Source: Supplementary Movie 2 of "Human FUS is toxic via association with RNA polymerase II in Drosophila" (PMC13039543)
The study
The authors express the human RNA-binding protein FUS, which is linked to ALS and frontotemporal lobar degeneration, in Drosophila, and study where it sits in cells, how it behaves there and how this relates to toxicity.

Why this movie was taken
It is the control for a companion movie of GFP-tagged wild-type FUS. Here the cells make only monomeric GFP fused to the nuclear localisation sequence of human FUS (mGFP-NLS), driven by fkh-GAL4 in larval salivary glands, a tissue chosen for its very large nuclei (about 20 µm across) with large, compacted chromosomes. Glands from wandering third-instar larvae were dissected and imaged live ex vivo, at room temperature in Schneider's medium, on a confocal microscope (60x oil objective). Single panel, one channel: GFP signal shown with the FIRE colour table (black and blue low, through purple and red, to yellow and white high). There is no separate DNA marker. One frame about every 1.02 s, for about 60 s; the printed clock is in seconds. Scale bar 10 µm.

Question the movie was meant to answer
How is the control GFP protein distributed within the nucleus, and does that distribution change over about a minute?

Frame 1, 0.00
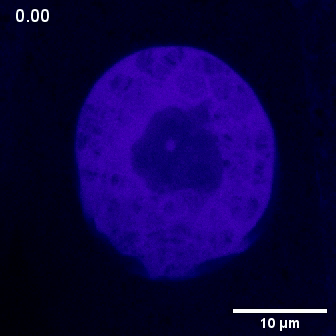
This salivary gland cell imports mGFP-NLS into its nucleus and holds it there, so the reporter fills a nucleus about 21 by 25 µm while the cytoplasm shows only about a tenth of the nuclear signal. From other work, the FUS NLS is a PY-type signal that transportin carries through nuclear pores, with RanGTP releasing the cargo inside [PMC7930572]. The nucleus is this large because the cell has replicated its genome repeatedly without dividing, leaving aligned chromatids bundled into banded polytene chromosomes.

Lacking FUS's RNA-binding and low-complexity domains, the reporter should mostly diffuse and show which spaces a small protein can enter. It is fairly even through the nucleoplasm, somewhat weaker toward the indented end, with no bright condensate-like foci. The small, weaker patches and short bars, many toward the periphery, are probably compact polytene bands that leave less room for GFP, though no DNA marker confirms this.

The central lobed body, about 10 µm across, is most likely the nucleolus. It still shows roughly two thirds of nucleoplasmic signal, some of it perhaps light from above and below, so its dense RNA and protein seem to limit GFP rather than shut it out. The roughly 1 µm spot inside it matches nucleoplasmic brightness, so it is probably a nucleoplasm-like cavity rather than a GFP assembly; in HeLa nucleoli, regions with nucleoplasm-like GFP signal were read as nucleolar vacuoles [PMC6053083].

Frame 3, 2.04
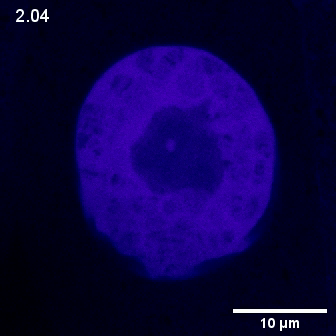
The nucleus keeps the same distribution of mGFP-NLS over these two seconds: the nucleoplasm stays filled, the probable nucleolus holds less, its small interior spot stays in place, and no foci appear. Nucleoplasm, nucleolus and cytoplasm all dim by a similar few per cent, which fits slight early bleaching or the detector settling rather than reporter moving between compartments.

The stable pattern fits a mobile protein at steady state. In HeLa nucleoli, GFP diffuses at roughly 8 to 15 µm² per second, and faster still in nucleoplasm [PMC6053083], so it crosses a micrometre in tens of milliseconds. If this reporter is similar, individual molecules have exchanged many times while the pattern held. The weak patches therefore more likely mark structures that limit GFP's access than slow-moving pools of GFP.

The presumed chromosome bands hold their places. Their outlines vary between images no more than the even nucleoplasm does, so this is image noise and no chromosome movement is shown.

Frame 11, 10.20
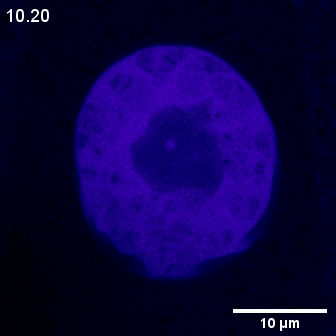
The nucleus still holds mGFP-NLS in the same steady distribution ten seconds in. Nucleoplasmic signal neither fades nor builds up visibly, no foci form, and the nucleolus keeps its lobed outline, reduced signal and interior spot. Import, any leak back to the cytoplasm and bleaching therefore cause no visible net change on this timescale.

The presumed chromosomes are equally steady. Near the envelope on the side away from the nucleolar spot, a weak patch consists of a short stack of parallel bars, and an isolated patch on the opposite side is a pair of bars with GFP between them. Alternating bars fit compact polytene bands separated by looser interbands that admit more GFP, which strengthens that identification. The crispness of these bars varies only as much as image noise, so the banding itself probably did not change.

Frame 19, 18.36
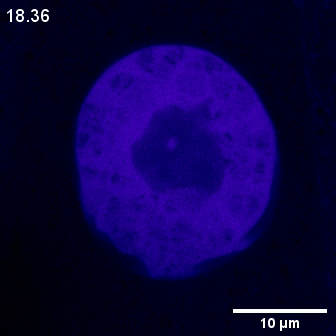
The nucleus keeps mGFP-NLS at the same steady distribution, with no foci, no further filling of the nucleolus, and no clear loss or gain of nucleoplasmic signal. The nucleolar spot also stays put at about the same brightness, as expected if it is a stable cavity in a dense body.

The presumed chromosomes keep their banding: the stacked bars and the isolated pair remain at full contrast, so compact and looser chromatin stay arranged as they were. That fits chromosomes held in place; in other work, salivary gland chromosomes contact the nuclear envelope at many preferred sites [PMC3961273].

Between the nucleolus and the envelope lies a faint, roundish zone about 3 µm wide with a slightly brighter rim. It may be a polytene arm cut crosswise through looser chromatin, admitting nearly as much GFP as the nucleoplasm, with reporter-filled nucleoplasm around it. The tapering extension at the nucleolar edge persists beside small weak patches, perhaps chromatin touching the nucleolus, but without a DNA marker that is a guess.

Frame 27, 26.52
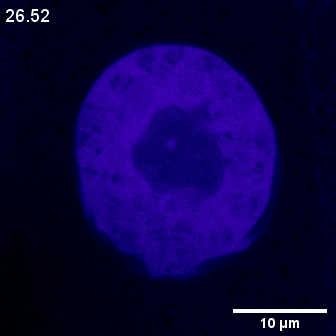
The nucleus keeps mGFP-NLS in the same steady state through this interval. The nucleoplasm stays evenly filled, the probable nucleolus still admits less of the reporter, and no foci appear. The reporter also does not build up on the presumed chromosomes, as expected for a GFP that carries only an import signal and has no RNA-binding or self-associating domains of FUS.

The isolated chromosome patch remains two bars with a GFP-filled gap between them, and the other bands also hold their contrast, so no motion of the bands is resolved beyond a slow drift of the whole nucleus. The nucleolar spot keeps its brightness.

The nucleolus is the one structure that alters, slightly. GFP signal has risen along part of its edge on the spot-bearing side and fallen along the edge facing the indented end, displacing the outline there by only about 0.1 µm. The nucleolus may be shifting or tilting a little within the nucleus, or the focus may be creeping through its lobed surface.

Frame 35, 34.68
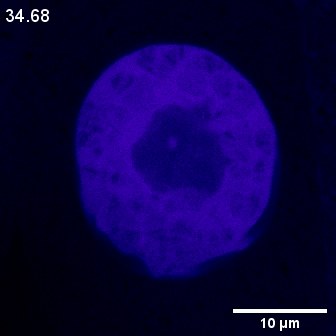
The nucleus keeps mGFP-NLS at the same steady distribution past the half-minute mark. The reporter forms no foci, nucleoplasmic signal shows no clear loss, and the nucleolus keeps its lobes, reduced signal and interior spot, which is still as bright as at the start.

The presumed chromosomes keep the same banding. The stack of parallel bars near the envelope and the isolated pair hold their contrast, so neither compaction nor loosening of these bands is seen. A short oblique bar beside the nucleolus has shifted by less than 0.1 µm relative to the rest of the nucleus. As the nearby nucleolar edge is also changing slightly, chromatin there may be moving with the nucleolus, but a small focus change could look the same.

The faint round zone between nucleolus and envelope persists unchanged, so it is a lasting structure, probably looser chromatin, rather than a chance fluctuation in GFP.

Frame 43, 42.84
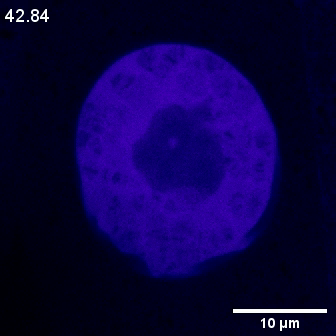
The nucleus still holds mGFP-NLS in the same overall distribution. The nucleoplasm neither gains nor visibly loses reporter, the nucleolus continues to admit less of it, and no foci form.

The nucleolar spot begins to weaken. Its excess over the surrounding nucleolus, steady for the first 35 seconds, falls by about a tenth in this interval, more than its earlier scatter, while its width hardly changes. Nucleoplasmic signal does not fall with it, so bleaching is not the cause. The presumed cavity may be closing, or sliding out of the optical section; these images cannot separate the two. Signal along the nucleolar margin on the spot-bearing side is also rising, so the section through the whole nucleolus is probably changing slightly.

The presumed chromosomes, by contrast, hold their pattern: the isolated pair of bars and the thin bars near the indented end stay at the same contrast as before.

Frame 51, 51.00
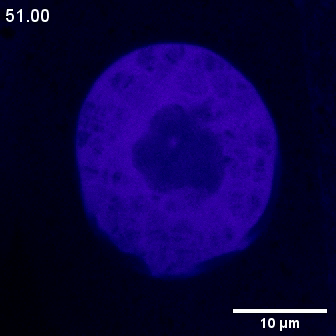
The nucleus still holds mGFP-NLS in the same overall distribution at 51 seconds. The nucleoplasm shows no clear loss of signal, the reporter forms no foci, and the nucleolus keeps admitting less of it.

The nucleolar spot goes on weakening in place, now about 15% below its original excess over the surrounding nucleolus, so this is a trend rather than flicker. Meanwhile one nucleolar lobe, on the spot's side of the nucleolus, becomes more clearly outlined: the notch between it and the next lobe gains GFP signal, and a small spot of stronger exclusion stands out at its tip as the rim beside it brightens. A nucleolus that tilts or shifts slightly, or a slow focus drift of well under a micrometre, would explain these changes together. The tip may be denser nucleolar material or attached chromatin.

The presumed chromosomes keep their banding, including the crossed bars along the envelope and the isolated pair, so whatever alters the nucleolus leaves most of the chromosome pattern alone.

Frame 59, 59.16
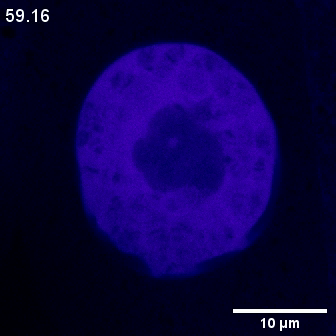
The nucleus nears the end of the minute with mGFP-NLS distributed largely as it began: nucleoplasm filled, the probable nucleolus at roughly two thirds of that level, and no foci or large loss of signal. The FUS import signal with GFP is therefore enough for nuclear accumulation, but produces no visible condensates in this nucleus. The steady pattern fits a freely mobile protein around slower structures, though mobility itself was not measured; photobleaching recovery would test it.

The presumed chromosomes keep their banding at the same sites and contrast, and the round zone between nucleolus and envelope persists, supporting a lasting chromatin structure.

The nucleolus continues its slow change. The spot is weaker again, its excess over the surrounding nucleolus down by nearly a quarter from the start, without broadening. The notch beside the lobe on the spot's side has filled with more GFP signal, and the small area of stronger exclusion at that lobe's tip remains, so it is probably a real structure in the section. Closure of the cavity, a slight tilt of the nucleolus and a small focus drift all remain possible.

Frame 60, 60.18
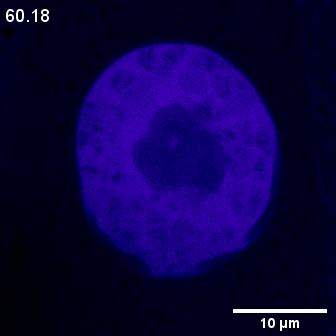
The nucleus shows no visible change in mGFP-NLS distribution over this last second. The reporter still fills the nucleoplasm without forming foci, the probable nucleolus still admits less of it, and the nucleolar spot stays put at its weakened level.

The presumed chromosomes do not change measurably either. The stacked bars near the envelope and the isolated pair of bars keep their pattern, and the small differences in crispness from the previous second are of the size of image noise. No condensation or puffing is seen, though a minute may be too short to catch either. The round zone remains slightly weaker than the nucleoplasm around it, consistent with looser chromatin that partly restricts GFP.

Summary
This salivary gland cell concentrates mGFP-NLS in its polyploid nucleus, leaving the cytoplasm at about a tenth of the nuclear signal. From other work, transportin carries the FUS NLS through nuclear pores and RanGTP releases it inside [PMC7930572]. Without FUS's RNA-binding and low-complexity domains, the reporter mostly shows which spaces a small protein can enter. From 0.00 to 60.18 s it fills the nucleoplasm, is reduced to roughly two thirds in the 10 µm lobed body (probably the nucleolus), and is reduced in small patches and bars that are probably compact polytene bands.

This pattern holds all minute, with no foci. All compartments dim by a few per cent together in the first two to three seconds, and little after that. The bands keep their places and contrast within image noise, while the whole nucleus drifts by about 0.3 µm. Only the nucleolus changes slowly: its bright interior spot is steady to about 35 s and then loses roughly a quarter of its excess signal, and parts of the nucleolar outline shift by about 0.1 µm.

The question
The control protein is distributed diffusely through the nucleoplasm, reduced but far from absent in the probable nucleolus, and reduced over presumed chromosome bands. It forms no resolvable condensates and does not build up on chromosomes. The overall distribution does not change over the minute, as frames 0.00, 34.68 and 60.18 show. In the companion movie, mGFP-FUS instead gathers in bright, granular accumulations between large dark areas that look like chromosomes.

The movie answers clearly for this nucleus and optical section. It answers only partly for chromosomes and nucleolus, because neither is marked, and light from above and below may raise the nucleolar reading. A steady pattern does not by itself prove mobility, and one nucleus cannot show how general this is.

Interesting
The spot inside the probable nucleolus weakens steadily after about 35 s (compare 34.68, 51.00 and 60.18) while the nucleoplasm does not. In HeLa nucleoli, regions with nucleoplasm-like GFP signal were interpreted as nucleolar vacuoles [PMC6053083]. I am confident of the weakening, but not whether the cavity is closing or leaving focus. Z-stacks with a fibrillarin marker, plus bleaching of the spot, would test this and whether it exchanges GFP with the nucleoplasm.

The nucleolar outline changes over tens of seconds: signal rises in notches on the spot-bearing side and falls along the edge facing the indented end, while most chromosome bands do not move. The nucleolus may be tilting or shifting within the nucleus, or the focus may be drifting. I have moderate confidence in the change and low confidence in the cause. Fast z-stacks with His2Av-RFP, with and without ATP depletion, would separate these.

The round zone about 3 µm wide between nucleolus and envelope persists throughout, with a slightly brighter rim. It may be a chromosome arm cut crosswise or a looser, puff-like region. I favour an arm, with low to moderate confidence. A DNA dye and RNA polymerase II labelling would distinguish them.

